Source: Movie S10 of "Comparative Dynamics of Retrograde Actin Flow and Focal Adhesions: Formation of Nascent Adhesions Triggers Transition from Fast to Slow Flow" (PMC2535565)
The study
The authors film spreading cultured cells to examine how focal adhesions and the retrograde flow of actin (movement of the network from the cell edge inward) relate to each other. Earlier work described two flow zones at the cell edge: an outer, faster lamellipodium and an inner, slower lamellum.

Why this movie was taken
To look at flow without focal adhesions. A REF-52 rat fibroblast was plated in serum-free medium on glass coated with poly-L-lysine, where cells attach and spread but, according to earlier work, do not develop specific focal adhesions or stress fibres. Single panel, enhanced phase contrast, greyscale, background-subtracted and contrast-stretched; no fluorescent marker. Images are 5 s apart, about 12 min in total. Field of view 41 µm × 31 µm; no clock or scale bar.

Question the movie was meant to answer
How do features in the spread part of the cell move, and does their speed depend on distance from the edge?

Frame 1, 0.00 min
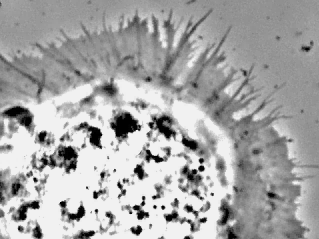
This REF-52 fibroblast is partway through spreading, held to poly-L-lysine mainly by electrostatic attraction between the polycation and its negatively charged surface rather than by integrins clustered on matrix. Its thick, rounded body, crowded with vesicles and other organelles, is ringed by a thin, nearly organelle-free skirt roughly 6–8 µm wide. Dark radial ribs cross the skirt and many project beyond its margin, so they are probably filopodia and their embedded actin bundle roots. Along the upper right flank, cell-free clefts separate some of these projections, where the sheet has either not filled in or has pulled back; one frame cannot say which.

In spreading fibroblasts generally, actin assembles against the edge membrane while membrane resistance and myosin II contraction drive the network inward. Focal adhesions are thought to act as a clutch, coupling that flow to the substrate, and to lie near the boundary where fast lamellipodial flow gives way to slower lamellar flow. Removing them tests whether that slowing still occurs. Without an actin label, ribs and small dense features in the skirt must serve as flow markers, and some may be vesicles or surface particles that move independently. No sharp inner boundary divides the skirt into two zones here, but only motion can reveal the speed profile.

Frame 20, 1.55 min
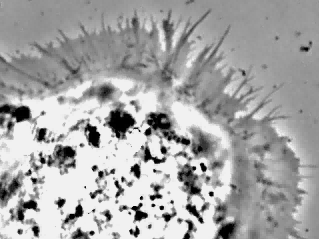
The cell draws its skirt inward all round while the long filopodial tips hold still. Toward the upper left, the forked base of a rib slides into the body and is lost, with nearby material moving at nearly 2 µm/min. Bundle pieces in the inner skirt beside the filopodial fan also move at about 2 µm/min, and a right-flank piece slows from about 2.4 to 1.7 µm/min on its way to the body. Stationary tips above a moving interior fit actin assembly at the front balancing flow, with bundles bent or dismantled near the body, although some tips may simply be stuck to poly-L-lysine.

Pooled over the skirt, moving features average just over 2 µm/min in its outer part and about 1.6 µm/min within 1.5 µm of the body, a gentle decline with no sharp step.

On the right flank, short radial bars appear in mid-skirt by about 0.5 min and seem to hold their depth, but pieces flow inward out of that zone as others arrive. They are probably bundles or membrane folds that keep being replaced. After 1.2 min the sheet there pushes forward by about 1 µm, so assembly outpaces flow locally, while the clefts beside the fan change little in area.

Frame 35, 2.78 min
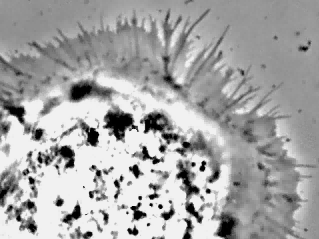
The cell pushes out a short-lived protrusion on the right flank and then draws it back in. The sheet there peaks about 1.2 µm ahead of its starting line near 1.6–2.0 min and returns to it by about 2.8 min. As it retreats, dense bars form behind it and run inward, at about 2.5 µm/min by 2.5 min. The retreating edge probably folds or thickens, and retrograde flow carries that material into mid-skirt. The fresh row of radial bars at 2.6 min is therefore new material, and a bar's depth is a poor measure of flow speed.

Along the top, the bent and oblique pieces in the inner skirt linger for about a minute, then fade, leaving fine, roughly parallel ribs. Old bundle ends are probably dismantled near the body while new actin is laid down at the front. Across the skirt, moving features still average about 2 µm/min in the outer half and 1.4 beside the body.

At the base of the large filopodial fan, dense material gathers along the body margin, consistent with bundles converging and piling up. Pale slits beside the main bundle lengthen, although phase halo may exaggerate the gaps.

A dense mass at the body's upper margin shifts about 3 µm sideways; it could be a fold or an organelle cluster, so it is no reliable flow marker.

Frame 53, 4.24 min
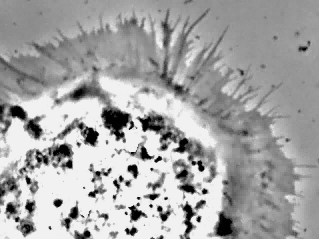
The cell moves a dense node about 2 µm inward along the largest filopodial bundle while the filopodium's tip stays put. The node runs at nearly 2 µm/min at first and slows to about 0.7 µm/min as it nears the dense material at the body margin, averaging 1.5. A fixed tip over a moving shaft fits growth at the tip matching retrograde flow, though the node could also be cargo sliding on the bundle. Its slowing could be jamming, but skirt features elsewhere show a milder version, averaging above 2 µm/min in the outer skirt and 1.4 within 1.5 µm of the body, so the flow probably decelerates gradually.

On the right flank, the wedge-shaped folds and bars flatten or break into spots while pieces run inward, and the edge slips back by about half a micron, so flow probably slightly outpaces assembly there. Along the top beside the fan, the sheet instead advances by nearly 1 µm, showing how locally the balance is set.

Near the body's upper left margin, the dense mass thins to a wedge and a neighbouring strand separates into two compact clumps. This suggests thicker cytoplasm being remodelled, probably under tension, rather than skirt flow.

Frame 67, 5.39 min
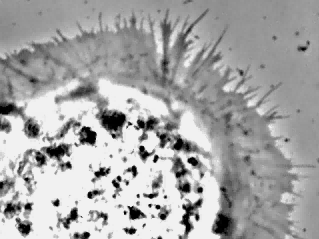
The cell's inward flow carries a dense spot on the right flank about 2.5 µm toward the body, from mid-skirt into the inner skirt. It moves at about 3 µm/min at first and 2.3 by the end, a gentle slowing rather than an abrupt one. Because the bars and spots around it fade while it moves, it is probably carried by the actin network, though a vesicle pulled inward by a motor could look similar. On the fan's main bundle another node moves inward at about 2.3 µm/min under nearly fixed tips.

The pile at the base of the filopodial fan disperses, so it was not a lasting jam. As it fades, a strand of denser material grows across the adjacent body margin. Incoming bundles may be dismantled or drawn into the cortex there, although a change in thickness would also alter phase contrast.

At the upper left, the sheet advances by about half a micron to nearly 1 µm between its filopodia, so assembly outpaces inward flow there. Along the top beside the fan, the earlier advance is withdrawn over the same minute, so protrusion comes in short, local bouts.

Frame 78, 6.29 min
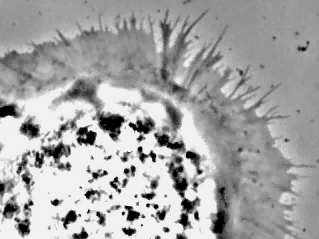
The cell keeps drawing actin bundles inward through its filopodial fan while the tips stay put. A dense node on the main bundle moves about 1.7 µm toward the body at nearly 2 µm/min, faster than the earlier node's average. It had already come down the bundle from near the fan's outer end, slowing from about 3 µm/min, so a single piece of bundle material crosses most of the skirt. A dense patch also re-forms at the fan's base, suggesting that material arrives and is cleared in repeated rounds there.

Just clockwise of the fan, the sheet draws back by up to about half a micron between several filopodia, exposing more of their shafts. Inward flow probably outpaces assembly locally, while bundled actin or attachment to poly-L-lysine holds the tips.

On the right flank, a dense spot leaves a short radial row of dots and moves inward at about 2.5 µm/min, while the row itself stays at its depth.

Along the adjacent body margin, the strand condenses into a compact wedge, and the upper left mass also thickens into one. Both could reflect actomyosin contraction or folding of thicker cytoplasm, but neither measures skirt flow.

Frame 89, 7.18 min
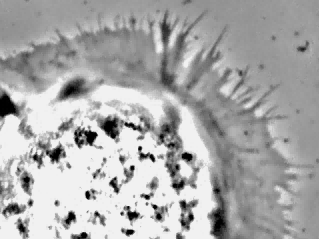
The cell keeps drawing actin inward beneath nearly stationary filopodial tips. The node on the fan's main bundle moves only about 0.5 µm before merging with dense material at the base. That is far slower than its earlier 2 µm/min and fits jamming against the body as well as slower flow there; the merging also blurs its position.

On the right flank, the dense spot that left the radial row travels on at about 2 µm/min to the inner skirt, while the row closes into a radial bar at the same depth. Its outer end stays fixed while material leaves from the inner end, so it is probably renewed in place. One compact spot nearby stays fixed throughout, so it is probably anchored or a surface particle, not a flow marker. Spots of the inner skirt give way to a band parallel to the body margin; a drop in focus near 7.1 min could produce part of that change.

The cleft lower on this flank opens outward, so sheet loss there probably outpaces assembly.

The upper left mass elongates and rounds into a lens by about 6.9 min, consistent with contraction or folding. The disappearance of its thin foot, and the fading of organelles, come with the focus drop.

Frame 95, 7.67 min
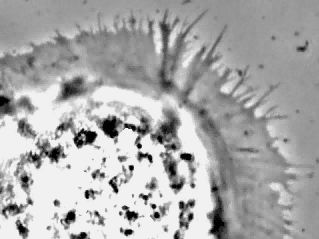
The cell continues to carry actin inward while its longest filopodial tips hold still. The dense material at the base of the fan's main bundle condenses into a compact knot about half a micron closer to the body. The neighbouring bundle also now shows dense material reaching the body margin, so bundle material probably keeps converging there before being dismantled or drawn into the cortex. The image is equally soft throughout this half minute, so focus does not explain the shift, but the knot's changing shape makes a flow speed unreliable.

On the right flank, the radial bar darkens and sharpens but barely shifts, although flow at about 2 µm/min would have carried it 1 µm. Spots were seen leaving its inner end over the previous two minutes, so it is more likely a bundle or fold renewed as material passes through than a slow piece of network, though something attached to the substrate may mark the site. It does not by itself reveal a slow zone. The lower cleft extends inward by about half a micron, consistent with continued local sheet loss.

The upper left mass keeps its size for most of the interval and only begins to pale and lose its lens outline at the end, too small a change to say whether it is thinning or unfolding.

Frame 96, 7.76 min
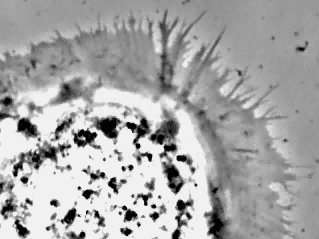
The cell probably did little new in these 5 s. Flow at about 2 µm/min would carry the actin network only about 0.16 µm, and the filopodial tips, clefts and right-flank margin hold essentially the same positions. Yet organelles throughout the body darken and sharpen together, while fine ribs and spots become clearer across the skirt. So simultaneous a change is better explained by refocusing than by organelle movement or actin assembly.

With the sharper view, the fan's main bundle resolves near its base into two closely spaced strands studded with dense spots, in place of the compact knot. The strands are probably converging bundles, or one bundle splaying where it meets the body; the knot is unlikely to have been dismantled so quickly.

The upper left mass abruptly looks smaller and more ragged, and this step also belongs to the refocus rather than to unfolding. The right-flank bar stays at its depth and resolves into a chain of dots, as expected if separate pieces pass along it, but 5 s is too short to test for flow.

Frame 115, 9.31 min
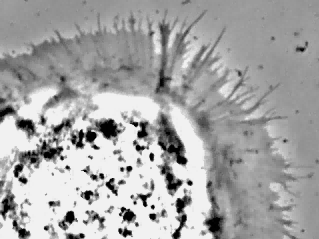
The cell reorganises its skirt while filopodial tips stay nearly fixed. On the fan's main bundle a dense stretch moves inward at about 2 µm/min, and the two strands coalesce into one straight shaft ending in a dense node by the body, favouring converging bundles over splaying. Clockwise of the fan, filopodia acquire long roots reaching across the skirt. Some become visible within half a minute, faster than flow at 2–3 µm/min would carry them there, so thickening or alignment under tension is likelier; early refocusing may contribute.

On the right flank, the radial bar shrinks to a faint stub at its old depth. A dense piece that gathers just inward of it by about 8.3 min moves toward the body at roughly 1.5–2 µm/min, again suggesting a fixed site that material leaves. It may have come from the bar or from the sheet beside it.

At the upper left, the ragged edge smooths as sheet fills its notches. Along the top, fine ribs give way inward to dense pieces parallel to the margin, perhaps bent bundles; this change in texture is not by itself evidence of slower flow.

Inside the body, a dense patch stretches into a straight-sided wedge, probably cytoplasm drawn out under cortical tension.

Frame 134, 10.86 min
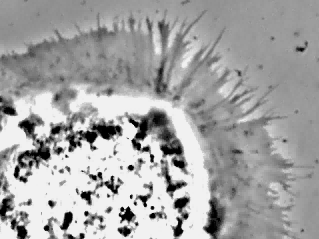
The cell sends a long pulse of material down the fan's main bundle. From about 9.4 min a dense front leaves the outer part of the bundle at 3–4 µm/min and slows to just under 3 µm/min as it enters the inner skirt, covering roughly 5 µm while the tips hold. This is flow across most of the skirt's depth, decelerating smoothly. The bundle shows two strands near its base again, so its coalescence was temporary.

On the right flank, a dense piece beside the old radial bar moves about 1.1 µm toward the body from about 10.1 min, roughly 1.6 µm/min, leaving a faint stub at the bar's depth. This supports a bar renewed as material passes through it, not one fixed to the substrate. The lower speed, closer to the body, fits the same gradual slowing and gives no sign of an abrupt mid-skirt step.

Along the top, the dense pieces parallel to the body margin drift inward and vanish, as if bent bundles were carried to the body and dismantled.

Inside the body, the wedge briefly extends toward the fan's base, then its apex rounds into a dense knob that merges with neighbouring organelles. That is probably remodelling of thick cytoplasm, and the straight-sided, tensed shape did not last.

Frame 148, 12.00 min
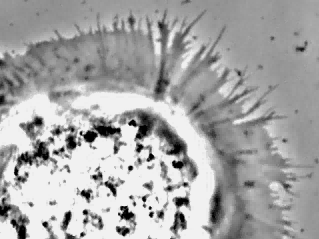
The cell's thick body pushes outward beside the right flank while the skirt keeps cycling. Its margin develops a notch around 11.3 min, which fills as nearby cytoplasm bulges out by roughly 1 µm, and the knobbed mass beneath the fan spreads into a band following the cortex. This could be pressure-driven flow of cytoplasm into a weak stretch of cortex, or thick cytoplasm advancing as spreading continues. A dense arc also forms in the adjoining inner skirt, perhaps incoming bundles collecting there or the sheet thickening.

At the upper left, a dense spot drifts inward nearly 1 µm in about 0.6 min. Farther left, oblique bars appear and the edge becomes notched, so the earlier smoothing there did not last. On the fan, the paired strands merge again, and the latest node travels in at about 2.4 µm/min until it reaches the body near 11.9 min and stalls.

By the end, inward flow is evident all round the skirt on poly-L-lysine. It is fastest in the outer skirt and slows gradually toward the body, with no abrupt mid-skirt step, and the final stall comes only where material meets the thick body.

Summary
This REF-52 cell's thin skirt works like a treadmill. Actin is presumably assembled at the edge, moves inward, and is dismantled or absorbed beside the thick body. Assembly and flow nearly balance, so after allowing for slight stage drift the long filopodial tips hold position from 0 to 12 min while structures behind them stream inward throughout. The balance varies locally and in bouts. The right-flank sheet pushed out about 1.2 µm near 1.6–2.0 min and was back by 2.8 min, sending dense bars inward as it withdrew. The sheet beside the fan rose and fell between 3 and 5 min, and the upper left filled in near 5 and 9.3 min. Over the whole movie the right-flank edge retreated by a few tenths of a micron to about 1 µm, depending on place.

Nodes on the fan's main bundle moved inward by 4.24 min, between 3.6 and 6.3 min, and between 9.4 and 12 min, each slowing near the body. Right-flank spots did so near 4.4–5.4, 5.6–6.7 and 10.1–10.9 min. A focus drop near 7.1 min and a refocus at 7.76 min account for some changes in organelle contrast. Late on, the body bulged beside the right flank. Myosin's part in driving the flow cannot be seen here.

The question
Largely answered. Features move toward the body everywhere in the skirt, and their speed does depend on distance from the edge, but gradually. Moving features average about 2.2 µm/min in the outer skirt, 1.6–2 in mid-skirt and 1.2 within 1 µm of the body, in all periods of the movie. On the fan's bundle, flow falls from about 3 µm/min or more to 1.6. Single features followed across most of the skirt bend smoothly rather than breaking at one depth. In the companion movie of a spreading 3T3 cell, the same measure shows a sharp step, from about 6 to 2.4 µm/min some 5–6 µm behind the edge. This fits the idea that the step needs adhesions, but that is a different cell type with faster flow, and the absence of adhesions was not imaged here. Slowing in the last micron or two may include jamming against the body. Markers are unlabelled, and some fixed dots had to be set aside as probable surface particles or attachments.

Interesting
1. The right-flank skirt widens from about 7 to 10 µm by 7.76 min, mainly because the body margin withdraws as the edge holds or retreats. The late bulge partly reverses this. The body may be contracting, or its rim flattening into skirt. I am fairly sure of the widening, though the phase halo blurs the margin, and unsure of the cause. Interference-based thickness imaging with and without blebbistatin could test it.

2. A radial bar on the right flank keeps one mid-skirt depth from about 5 to 12 min, while dense spots leave its inner end or form just inside it and move inward at 1.5–2.5 µm/min. The site is fixed but its contents are not. It could be a standing fold, a place where bundles assemble, or a small attachment that dents the passing network. The streaming is clear, the site's identity is not. Actin speckles with a membrane dye would distinguish these, and paxillin would reveal any residual adhesion.

3. Filopodial tips stay fixed while material streams down the fan's bundle at 2–4 µm/min and the sheet between filopodia retreats. Tip growth probably matches flow, though tips stuck to poly-L-lysine with cargo sliding along the shaft would look alike. The stationarity and streaming are clear, the cause is not. Photobleaching actin in the shafts and interference reflection imaging of tip contact would test this.

